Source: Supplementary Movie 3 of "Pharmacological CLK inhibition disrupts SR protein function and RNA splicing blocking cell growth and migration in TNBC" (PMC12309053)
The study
The authors treat cultured human triple-negative breast cancer cell lines with T-025, a small-molecule inhibitor of the CLK kinases, which phosphorylate SR splicing proteins. They examine proliferation, cell cycle, migration, RNA splicing and the splicing factor SRSF7.

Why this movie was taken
It belongs to a set of three from the random cell migration assay in MDA-MB-231 cells: 0.1% DMSO control, 500 nM T-025 and 1 µM T-025. The file has no caption; from file order this is most likely 1 µM T-025, but 500 nM is possible. Cells on collagen-coated plates were treated for 24 h, stained with the live DNA dye Hoechst-33342 for 1 h, then filmed with a 20x objective. Single greyscale panel: white marks nuclei; cell bodies are not labelled. The methods state one image every 15 min for 15 h; this file has 50 frames and no printed clock. Scale bar 100 µm.

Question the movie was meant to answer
How do the cells, followed by their nuclei, move over several hours after a day in T-025, for comparison with the control movie?

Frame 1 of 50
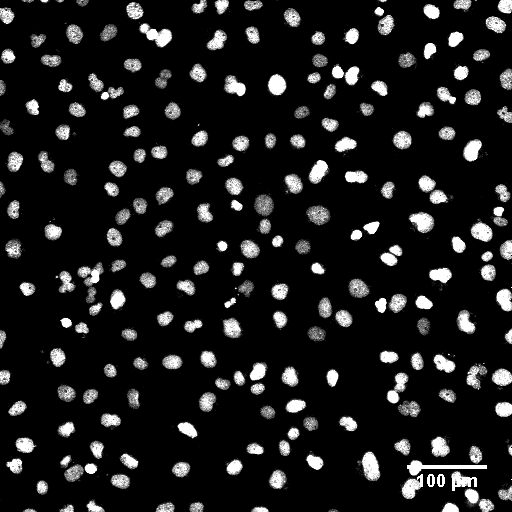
These are MDA-MB-231 cells, mesenchymal-like breast cancer cells known to crawl individually. On collagen, integrins grip the matrix, actin polymerisation pushes the front forward, and actomyosin contraction pulls the rear and nucleus along. Only the Hoechst-stained DNA is visible, so each nucleus stands in for a cell whose protrusions are unseen. CLK kinases normally phosphorylate SR proteins, including splicing factors of the SRSF family, controlling their release from nuclear speckles and their exon choice. After 24 h in T-025, altered transcripts have had time to change protein levels, and the movie asks whether the cells can still move.

The cells are spread through the field at moderate density, about 220 nuclei with no cohesive sheet, leaving room to wander. Many nuclei are smooth ovals about 20–27 µm long, but others are notched, bilobed or multilobed, and a few are much larger. That could reflect faulty division or a weakened nuclear envelope, though this line has irregular nuclei even untreated, so the drug cannot be blamed without the control. Some small, compact, very bright nuclei probably belong to dying or rounded cells; brightness also varies with dye uptake and DNA content. Motility cannot be judged from a single frame.

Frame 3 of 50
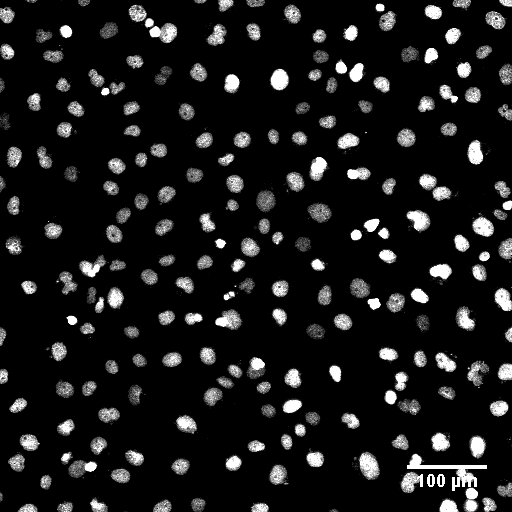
The treated cells can still move, but unequally. Over this half hour (at the stated 15-min interval) most nuclei shift only a few micrometres, and part of that is a shared displacement in one direction, more likely stage drift than crawling. Against it, a few cells clearly travel: one oval nucleus moves nearly 20 µm, and a small bright one pulls more than 20 µm away from the neighbour it touched. Compact bright nuclei also slide over or out from beside larger ones, so some merged or lobed outlines are two overlapping cells, not single misshapen nuclei. These may belong to rounded, weakly attached cells, which can be displaced without active migration.

One textured oval nucleus shrinks and brightens into a small round body by the second image. Chromatin compacts this way in mitotic rounding or early apoptosis; a later split or fragmentation would decide. The multilobed nuclei keep their lobes, so those shapes are not a passing deformation on this timescale.

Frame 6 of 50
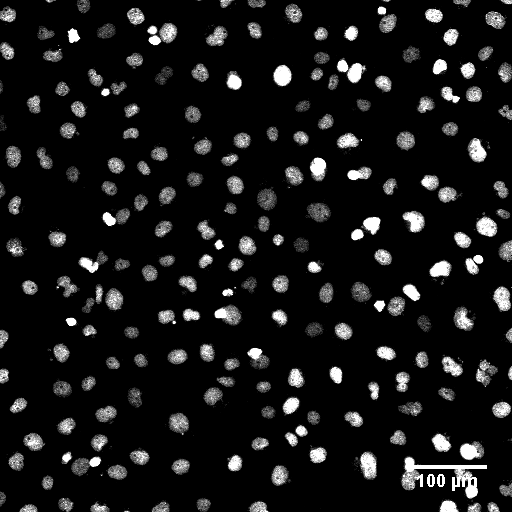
Motility stays concentrated in a minority of cells: over about 45 min most nuclei end within a few micrometres of where they began, while a few travel roughly 20 µm, close to 0.5 µm/min. One traveller, beside a bilobed neighbour, narrows from a compact oval to a rod and then an hourglass as it goes. Actomyosin and microtubule forces are probably squeezing a soft nucleus forward, though rotation of a flattened nucleus could contribute. The drug has therefore not abolished movement, but only the control can show whether it slowed it.

The nucleus that condensed in the first half hour has not divided: it stretches, then shrinks into a ragged, angular body with no daughter beside it, which favours apoptosis over mitosis. Another oval, textured nucleus compacts into a small bright body and shifts nearly 20 µm to lie against its neighbour, consistent with rounding for mitosis or early apoptosis; it has not divided or fragmented.

The large multilobed nucleus spreads its lobes apart while its chromatin stays diffuse. Lobe number may persist, as noted earlier, but their arrangement is not rigid, suggesting flexible links or separate micronuclei-like parts.

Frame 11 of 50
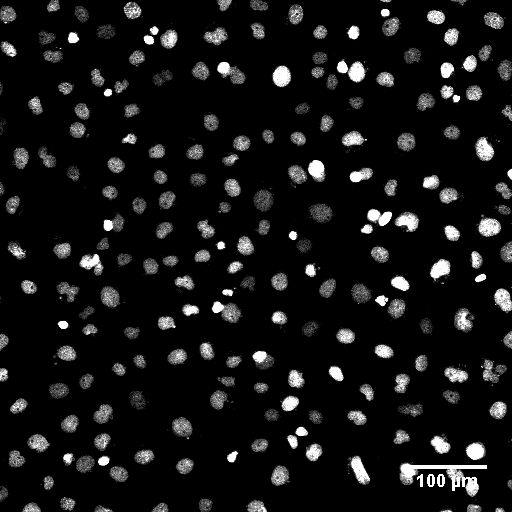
Several cells sustain directed crawling over these 75 min (at the stated interval), so the protrusion-adhesion-contraction cycle still works after a day in drug. One oval nucleus advances about 25 µm in near-continuous steps, roughly 0.3 µm/min, with its smooth outline kept. Most others remain within several micrometres; the median nucleus ends under 4 µm from its start.

A second behaviour is abrupt. One textured nucleus stays put for about 45 min, then within one interval becomes a compact, bright body about 16 µm away. Chromatin condensation with cell rounding and partial detachment would explain both; such displacement should not be counted as crawling. Another oval shrinks to a small, pointed remnant, favouring apoptosis over mitosis.

Two bright nuclei in contact resolve into three unequal bodies, so one fragmented or divided, or a hidden nucleus emerged. Overlap is real elsewhere: a bright nucleus slides away and exposes a dimmer one beneath. I see no clear metaphase plate or symmetric anaphase in any of these frames, though in so short a stretch that alone would mean little.

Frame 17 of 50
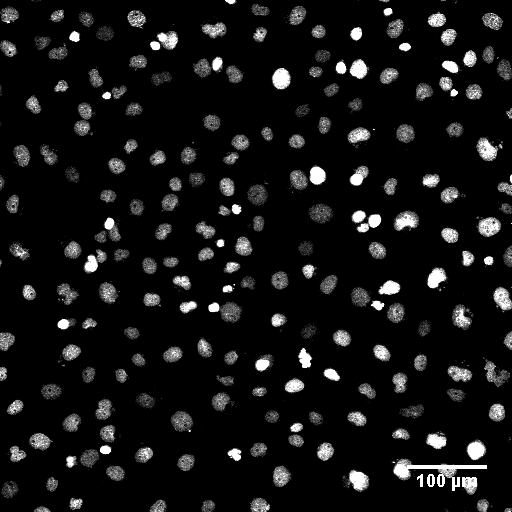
Apoptosis now looks the better explanation for at least one abrupt compaction. Over these 90 min (at the stated interval), one textured oval nucleus holds position for about 30 min, then within one interval becomes intensely bright and jumps nearly 30 µm. It later turns irregular and knobbly without separating into daughters. Chromatin condensation followed by nuclear fragmentation fits best, though abnormal mitosis remains possible. The jump suggests that the rounding cell lost most of its adhesions. A second, dim oval condenses over two intervals and shifts nearly 20 µm.

The small body left by the cell that condensed in the previous interval apparently shows how loose such cells become. It travels nearly 80 µm, almost all in the first 30 min, passing over an intact nucleus, then lodges beside another and stays there. That far outpaces the crawlers and suggests drift, ended by sticking to a neighbour.

Compaction is not always terminal: one of two small, bright, adjacent nuclei becomes a dimmer, textured oval, perhaps as its cell respreads or as a recent daughter decondenses. A stretched, rod-like nucleus also shortens abruptly, probably as tension is released.

Attached cells still crawl, the farthest by about 34 µm, but most remain near their starting points.

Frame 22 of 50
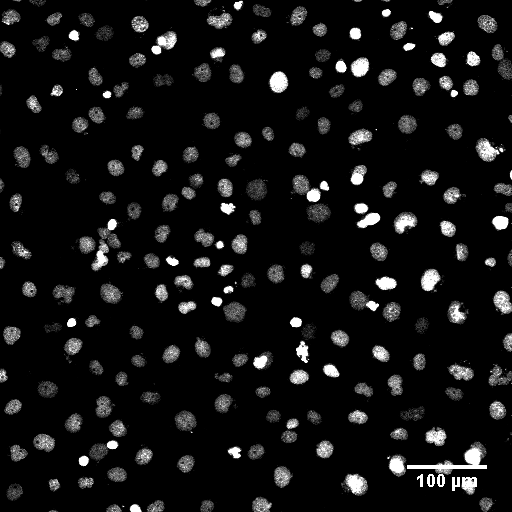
Cell death increasingly looks like an ongoing process alongside crawling. Over these 75 min (at the stated interval), a large textured nucleus near the field edge holds its place for an hour, then within one interval condenses and shifts about 17 µm. Another compacts and jumps roughly 21 µm. Such switches suggest abrupt rounding and adhesion loss; mitotic entry could begin similarly. A knobbly nucleus grows more ragged and sheds small pieces, favouring apoptotic fragmentation. A large bright nucleus resolves into two unequal bodies, so fragmentation, abnormal division or an emerging neighbour are all possible. The drifted body that had lodged beside a dim nucleus now overlaps it, and the two end as one lumpy bright mass, so that neighbour may be condensing too.

Other cells retain flexible, probably functional nuclei: one notched, bright nucleus becomes a smoother, dimmer oval, as expected if its cell respreads. Some attached cells still crawl, the farthest, with a lobed nucleus, by nearly 30 µm, while most stay within several micrometres. The drug could be killing cells, since T-025 causes apoptosis in another triple-negative line, MDA-MB-468 (PMC5991599), but Hoechst and illumination can also damage them.

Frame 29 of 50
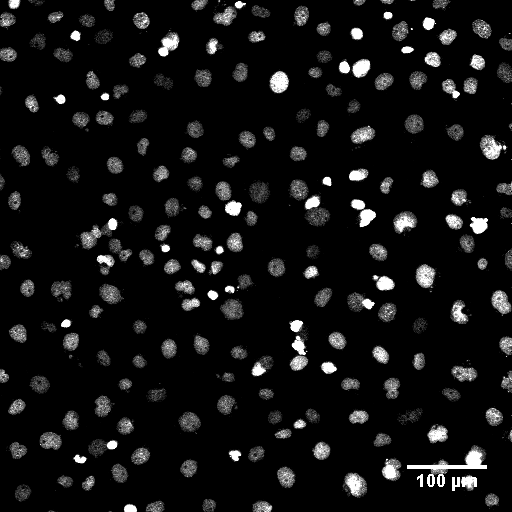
Apoptosis now shows a clearer second step: nuclei that were already condensed are breaking up. Over these 105 min (at the stated interval), one smooth, compact nucleus holds its shape for the first 15 min, splits into unequal lumps within the next interval, then spreads into a jagged, many-lobed mass nearly 30 µm from its start. Elsewhere another compact nucleus turns lumpy within about 45 min. In apoptosis generally, caspases cleave lamins and activate DNA cutting, so condensed chromatin falls apart; that sequence fits, and neither nucleus yields two equal daughters. Mitotic catastrophe with scattered chromosomes remains possible.

A bright oval nucleus gains a small satellite within the first 15 min and keeps it for the remaining 90 min, probably a nuclear bleb or early fragment. By contrast, the C-shaped nuclei keep their form, so an odd outline does not mean imminent death.

Surviving cells still crawl: two intact, textured nuclei move about 35 and 31 µm net, near 0.3 µm/min, while most remain close to where they were.

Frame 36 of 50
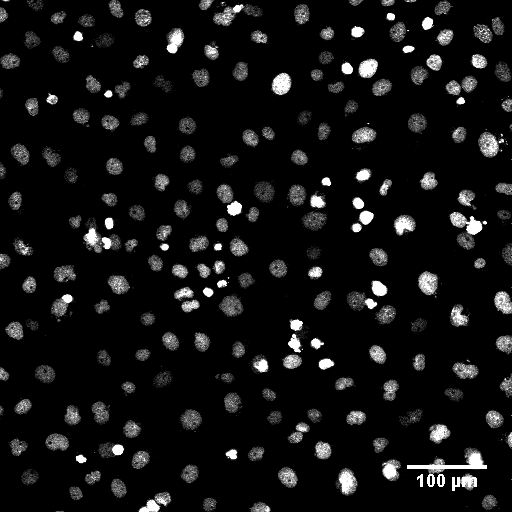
Crawling and cell death continue side by side, and here they meet. Over these 105 min (at the stated interval), one oval nucleus travels about 42 µm in a sustained direction, roughly 0.4 µm/min. It starts separated by a gap from a small condensed body that is lying still; within the first interval nucleus and body touch, and from then on the body travels with it, briefly leading on the side it is heading toward and then sitting at its edge. The crawling cell has probably run into a dying cell's remains and stuck to or engulfed them, so a moving bright body is not always drifting loosely, and none should be counted as crawling on its own.

Another oval, textured nucleus condenses within the first interval and jumps about 20 µm, then shrinks to a pointed remnant without producing equal daughters, supporting apoptosis. A bright bilobed nucleus stretches into a rod, overlaps a large textured neighbour, and resolves into two bright bodies; fragmentation, division or neighbour condensation remain possible.

The satellite noted earlier beside a bright nucleus persists until the last 15 min and is then no longer visible, so it may have been a reversible bleb, detached, or rotated out of view. Most attached cells still move only several micrometres.

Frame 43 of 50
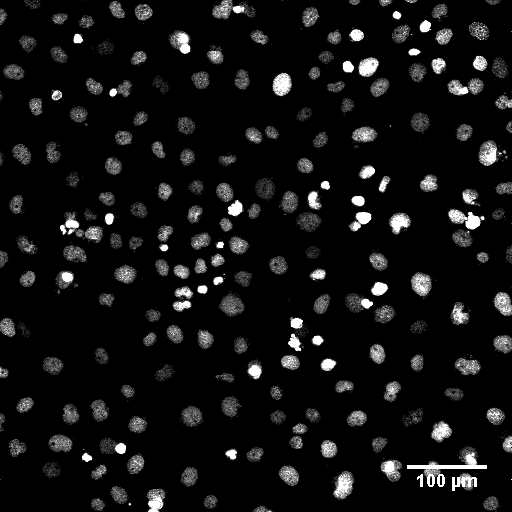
Fragmentation now best explains the two bright bodies over a large textured nucleus, probably the unresolved pair noted earlier. Over these 105 min they draw together, then break into several unequal lumps that shift roughly 30 µm off that neighbour. They yield no matched, decondensing daughters, which fits apoptotic bodies better than division. The textured nucleus beneath emerges whole, so it was overlapped by the dying material rather than being part of it. Neighbours' protrusions may have pushed the debris, or it may have drifted on weak adhesions.

The cell that picked up a condensed body keeps crawling, another 35 µm at near 0.3 µm/min, with the body still travelling along. That body moves from the nucleus's edge to lie within its outline, strengthening the case for attachment or engulfment, although without a membrane marker it could simply sit on top. A kidney-shaped nucleus also advances nearly 30 µm, so irregular nuclear shape does not prevent migration. Most attached cells still stay within several micrometres.

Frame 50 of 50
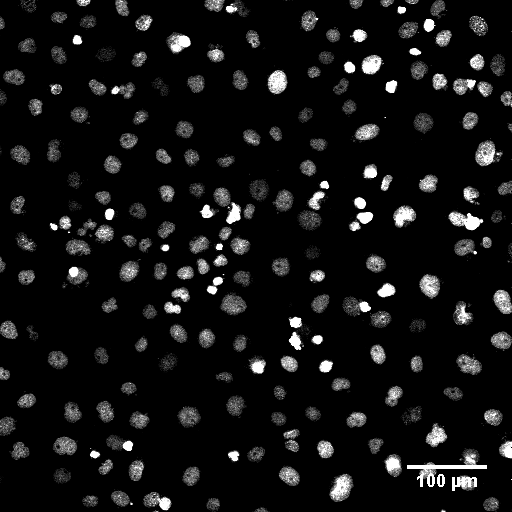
Dying cells continue to join the condensed population as survivors crawl among their remains. Over these last 105 min (at the stated interval), one textured oval nucleus stays diffuse for at least 75 min, then within one interval brightens and shifts about 17 µm. It tightens further by the end. Another nucleus, near an older knobbly one, condenses just before the movie ends, too late to separate apoptosis from mitotic rounding.

A small fragment beside a lumpy apoptotic mass reaches the neighbouring intact nucleus, then travels around its edge to the far side. The neighbour has probably captured an apoptotic body, though passive sticking would look similar. The earlier crawler still carries its condensed companion over roughly 15 µm, but the body slides back to the nucleus's edge and then across to its other side, as a body in the cytoplasm or on the cell surface could. Another nucleus moves about 20 µm.

T-025-treated cells therefore remain motile, but barely: the median nucleus ends about 4 µm from its start, against roughly 30 µm in the companion film that is probably DMSO. That film also shows repeated anaphases over the same frames; none is seen here, so these cells appear to have stopped dividing as well as slowed.

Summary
MDA-MB-231 cells crawl by front actin protrusion, integrin adhesion to collagen, and actomyosin contraction that draws the nucleus along; here only Hoechst-stained nuclei report this. CLK inhibition should alter SR-protein-dependent splicing, and these cells had a day of T-025 before filming. At 15 min per frame, the 50 frames cover about 12.25 h, short of the stated 15 h. Hoechst fades by over a third, mostly in the first 2–3 h, so overall dimming is not biology.

A small minority of cells crawled at roughly 0.3–0.5 µm/min throughout, while the median nucleus ended only 3–5 µm from its start in each interval. Large, notched and lobed nuclei were present at the start, and many persisted. Repeatedly, a diffuse nucleus condensed and jumped 15–30 µm, mostly within 15 min, as expected for rounding and lost adhesion. One condensed nucleus was ragged by about 1.25 h and others broke up from about 5–7 h, best explained by apoptosis. Compact bright bodies rose from about 20 in the early frames to 28 in the last ones, and survivors crawled among them. No cell was seen to divide, and nuclear number stayed near 215.

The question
Answered by comparison, with caveats. After a day in T-025 the cells remain motile, individually, unequally and without shared direction, but they are strongly slowed. Nuclei tracked for most of the film ended a median of 19 µm from where they began. In the companion film that file order makes the DMSO control, nuclei covered 30–37 µm in a single 75–105 min interval. Median steps per frame were about 8 µm there, 1.5 µm in the other treated film and 1.1 µm here. That order supports 1 µM for this movie, but the doses are inferred, each condition is one field, and centroid jitter inflates the slow values. Sustained crawling still occurred: about 25 µm in 75 min (frames 6–11), 34 µm (11–17), 35 µm (22–29), and 42 then 35 µm by a single cell (29–43). Condensed bodies should be excluded from tracking, since their jumps would inflate speed.

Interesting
1. The treated cells appear to have stopped dividing. The probable control film shows plates splitting into matched pairs at the same sampling, with about 40 candidate anaphases, and its nuclei rise from 230 to about 310; here neither of two candidate pairs was a division. Nuclei that condense are therefore more likely dying than completing mitosis. Confidence: high for absent division in this field, moderate for cause. Test: phospho-histone H3, EdU and DNA content, caspase-3/7 reporter, and dye-free controls for phototoxicity.

2. Nuclei are enlarged and often lobed: median area is about 30% above the probable control at frame 3, and lobed nuclei persist for hours while some still migrate. Arrest after DNA replication or earlier failed division could explain this. In other human cells, short treatment with the CLK inhibitor TG003 did not raise multinucleate cells (PMC4855533), so failed division is not a given. Confidence: high for persistence, moderate for enlargement, low for cause. Test: DNA content, lamin staining, and filming H2B-labelled cells from drug addition.

3. Crawling cells may capture dying neighbours. One condensed body stayed within about 10 µm of its place until a crawler reached it around frame 30, then travelled with that cell to the end, moving across and around its nucleus. This could be efferocytosis or passive sticking. Confidence: high for pick-up and co-movement, low for engulfment. Test: membrane label, pH-sensitive dye on apoptotic cells, confocal sections.

